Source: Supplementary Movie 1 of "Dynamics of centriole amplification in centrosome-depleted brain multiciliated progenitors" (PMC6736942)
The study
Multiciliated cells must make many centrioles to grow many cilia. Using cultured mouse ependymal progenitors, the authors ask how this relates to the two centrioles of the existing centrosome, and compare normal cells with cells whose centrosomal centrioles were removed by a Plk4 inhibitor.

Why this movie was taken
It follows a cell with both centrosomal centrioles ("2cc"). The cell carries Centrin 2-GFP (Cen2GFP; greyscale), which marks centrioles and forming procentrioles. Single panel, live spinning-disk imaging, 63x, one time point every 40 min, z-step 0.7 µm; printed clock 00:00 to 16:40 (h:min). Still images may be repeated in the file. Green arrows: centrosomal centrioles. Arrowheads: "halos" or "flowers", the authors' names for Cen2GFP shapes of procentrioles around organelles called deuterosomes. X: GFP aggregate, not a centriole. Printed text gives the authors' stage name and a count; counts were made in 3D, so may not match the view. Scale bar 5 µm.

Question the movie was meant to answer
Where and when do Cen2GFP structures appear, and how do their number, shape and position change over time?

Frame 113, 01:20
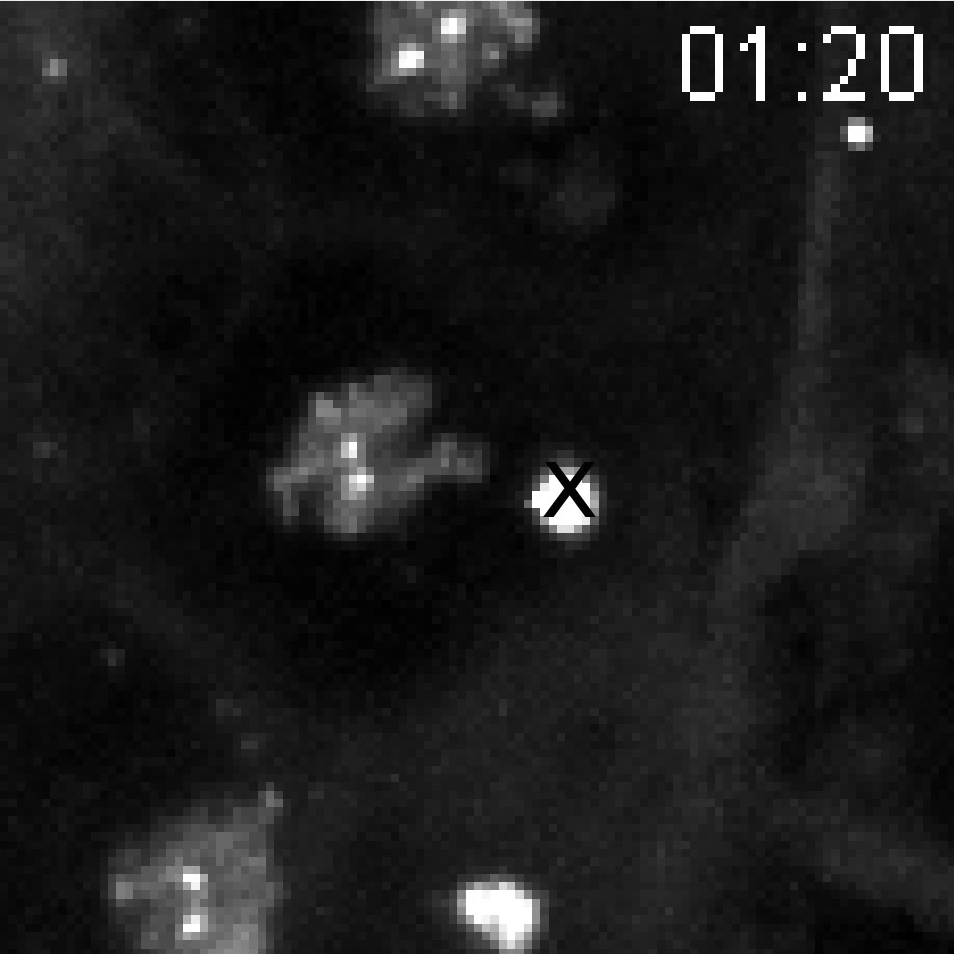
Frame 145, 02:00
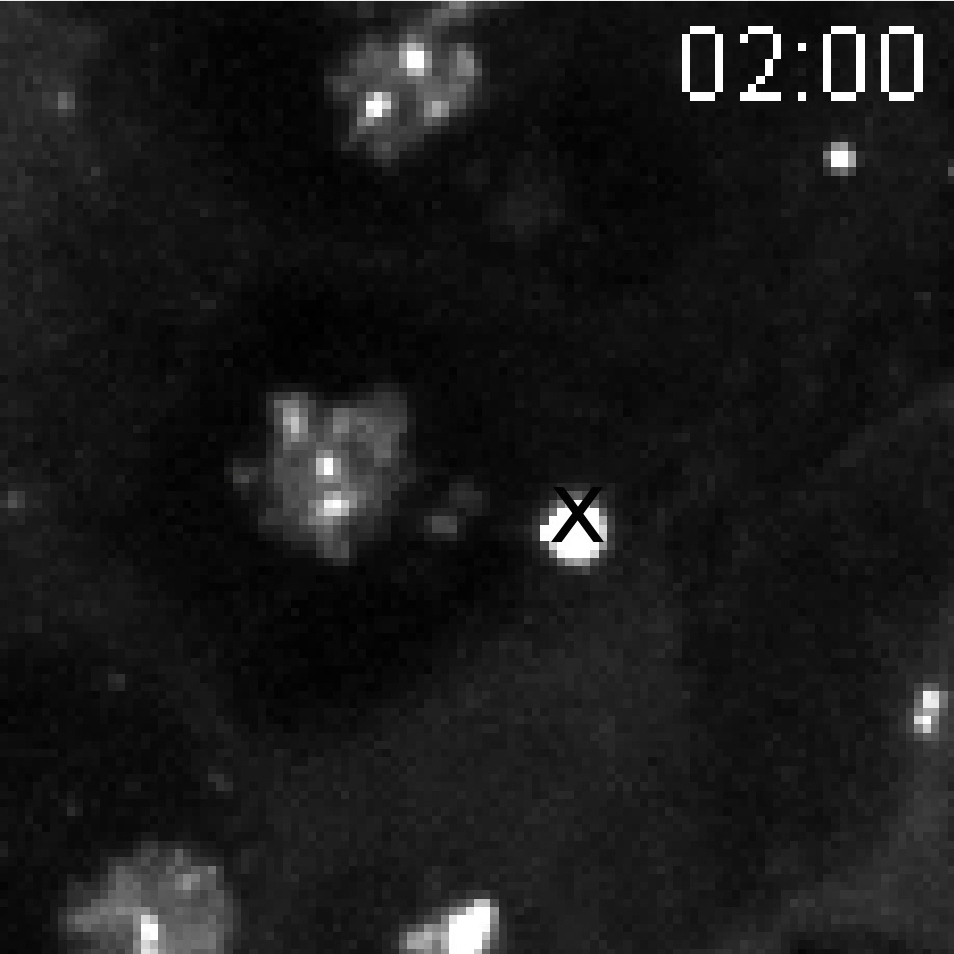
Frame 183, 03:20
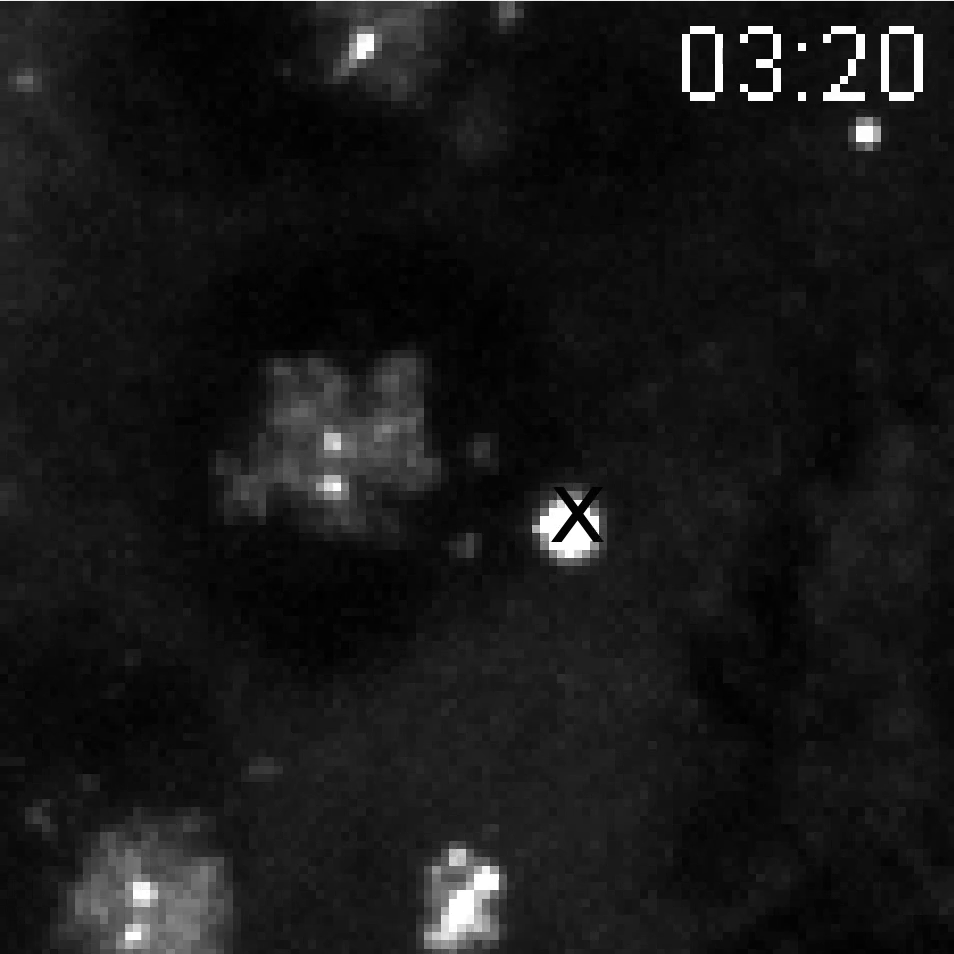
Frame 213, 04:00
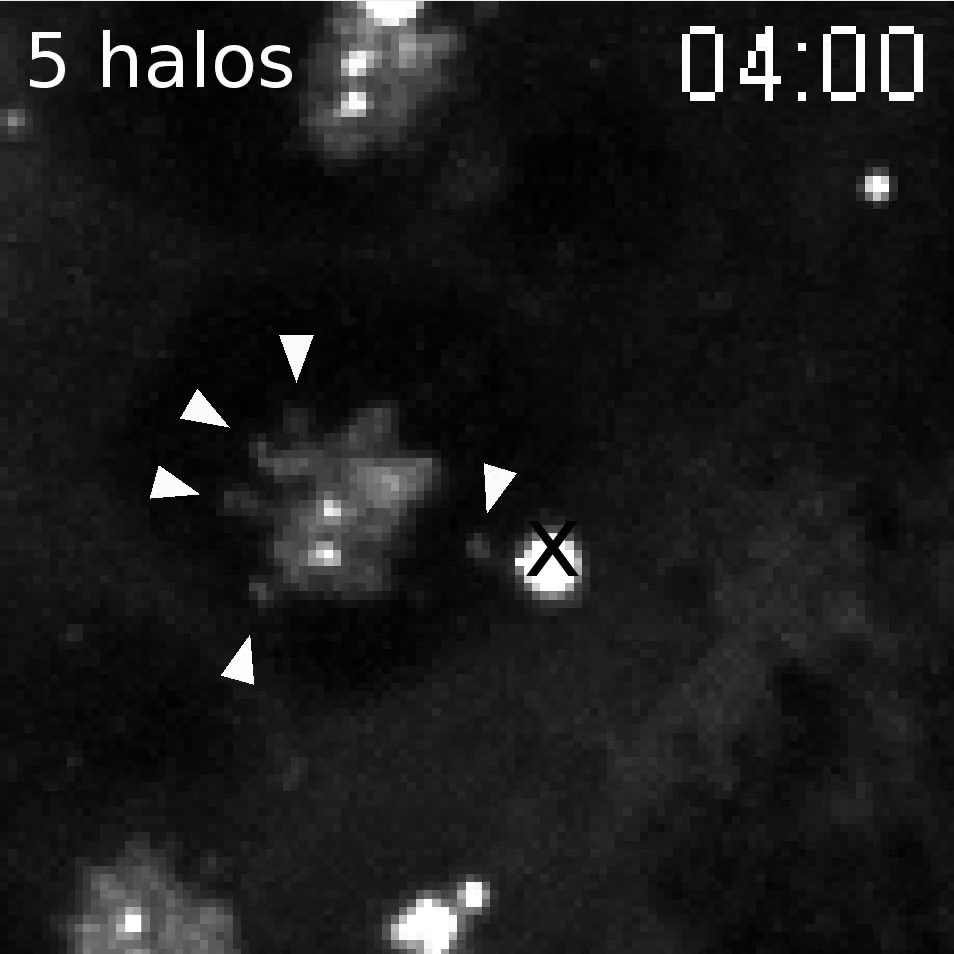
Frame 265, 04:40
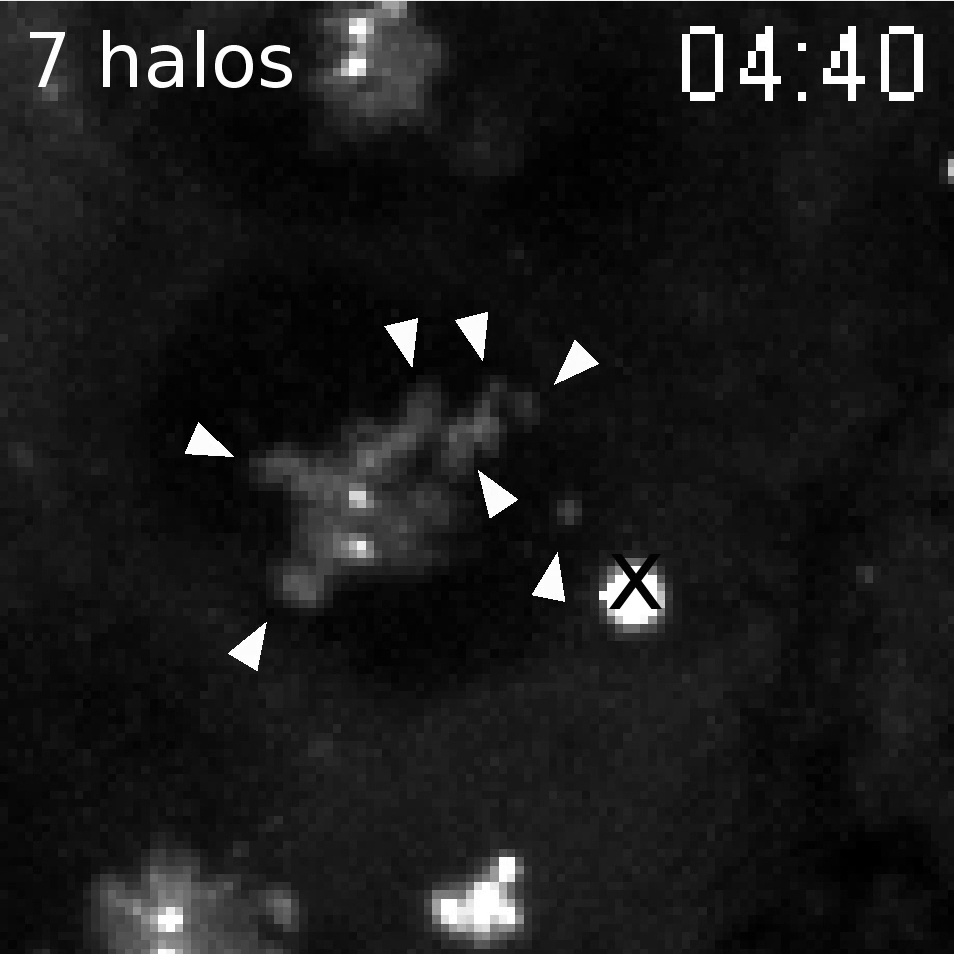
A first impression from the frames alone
Cloud arms and lobes repeatedly give way to strings of discrete bodies later marked as halos. Seen: an arm at 01:20 is replaced by two faint bodies near its former tip at 02:00, and the authors mark two halos in that region at 02:40. Arms with marked halos at 04:40 become a broken arc of bodies at 05:20. A curved arm carrying marked halos at 06:00 is separated from the cloud by a gap at 06:40. Inference: deuterosomes may condense inside extensions of a centrin-rich zone and be left behind when the zone retracts, so their immediate source could be the cloud and not a centriole wall. Movement between exposures, or overlap in this view, could look the same.

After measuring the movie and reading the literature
Centriole-building bodies join and leave a cloud
In one brain cell, projections from a glowing cloud around the old centrioles gave way to separate centriole-building bodies three times, but images 40 minutes apart cannot show whether the projections drew back or were simply bodies moving out of and into the cloud, a movement already described.

What decides the first reader's idea is missing: a deuterosome marker and imaging every minute or two. From this file the cause cannot be told.

Multiciliated cells build most centrioles on deuterosomes. With Cen2GFP these show as halos near a cloud around the two old centrioles. The reader saw arms of the cloud replaced by strings of bodies and suggested that deuterosomes condense in arms and are left when these retract.

The change of shape is there in 3 of 3 sequences, in one cell. Connected reach falls from 3.4 to 3.0, 5.5 to 4.5 and 5.9 to 3.0 um. The second separation is partial and depends on threshold. The stills are distinct.

I prefer, at about 70%, that arms are halos close together, touching the cloud. Rows of bodies as wide as the isolated ones fuse into one piece at spacings up to 0.8 um. Two of three arms have dips (0.40, 0.48) far beyond a simulated smooth band (0.03-0.12) and within the range for rows; the 01:20 arm is less clear (0.22) and wider than one body. The authors had already marked halos in the arms in two of three sequences. Reach also rises again, from 05:20 to 06:00 at all three thresholds.

Some measurements go the other way. The cloud within 3 um shrinks in 3 of 3 sequences, and outer signal falls in 2 of 3, as retraction could produce. But the cloud also shrinks in the step where a projection returns, and its signal declines over the movie. A granular cloud arm could also look beaded.

Movie 2, one cell without old centrioles, shows bodies leaving and rejoining a cloud, by eye, and no clear retracting arm. This agrees with the paper's own finding that centrosomal centrioles are dispensable.

The source paper cites this movie for halos that move away and back and raises generation in the pericentriolar material. Its figures show clouds with bodies around, not arms retracting. The nearest paper opened, PMC13142301, shows DEUP1 and CEN2-GFP foci emerging from a cloud and moving back and forth, dependent on microtubules and dynein. PMC7904937 shows deuterosomes travelling with fusing Pcm1 foci.

So the cloud as source and the two-way movement are known. Only deposition by retracting arms would be new; it is untested and I give it 8%.

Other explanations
(a) Deuterosomes condense in true cloud extensions that retract and leave them. For: body radius matches the old tip in sequence 1 (3.1-3.4 against 3.4 um); cloud core shrinks in 3 of 3; outer signal falls in 2 of 3. Against: halos marked before separation in 2 of 3; beaded arms in 2 of 3; projection returns; core also shrinks in the return step. About 10%.
(b) Mixed: cloud material and halos both occupy the arm, at least at 01:20. Fits arm width and granularity. About 12%; not separable without a second marker.
(c) Overlap in the view or focus change only (z-step 0.7 um). Counts were in 3D and the authors describe true backward movement, but no z-stack is available here. About 8% as sole cause.
(d) Noise, compression, threshold: rejected for sequences 1 and 3; sequence 2 is partly threshold-dependent.
(e) Halos leaving a centriole wall directly: not testable in this movie; bodies also appear without centrioles in Movie 2.

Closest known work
PMC13142301 (bioRxiv, opened), nearest: mRuby-DEUP1/CEN2-GFP brain cells; a DEUP1 cloud forms around the centrosome (n>30 cells), foci emerge from it, CLEM shows nascent deuterosomes in fibrogranular material, back-and-forth movements (13/15 cells for later deuterosomes), blocked within minutes by nocodazole or dynapyrazole. Same: cloud as source, back-and-forth. Left as new: only whether arms retract and deposit bodies; not mentioned in the passages I read.
PMC7904937 (opened): deuterosomes move with Pcm1 foci, which fuse; Pcm1 loss disperses them. Differs: Pcm1 marker, fusion and not separation.
PMC6736942 (source, opened): halos move away and back; PCM-cloud origin without centrioles.
PMC5500891 and PMC7938805: search results only, not opened.

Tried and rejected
First thresholding without a cell limit mixed in neighbouring cells. Automatic centriole detection failed in several stills. Width at one 06:00 position was an arrowhead (0.23 um) and is not used. My earlier statements that X contributes 1-2 um2 and that the cloud drop follows simply from losing attached halos are withdrawn: the first was not measured, and the second is contradicted by shrinkage inside 3 um. Arm lines were placed by hand; simulated bands are smoother than a granular cloud, so that test rejects a smooth arm only. Movie 2 was not measured because bright neighbouring cytoplasm spoils thresholding. No tracking of identity across 40 min.

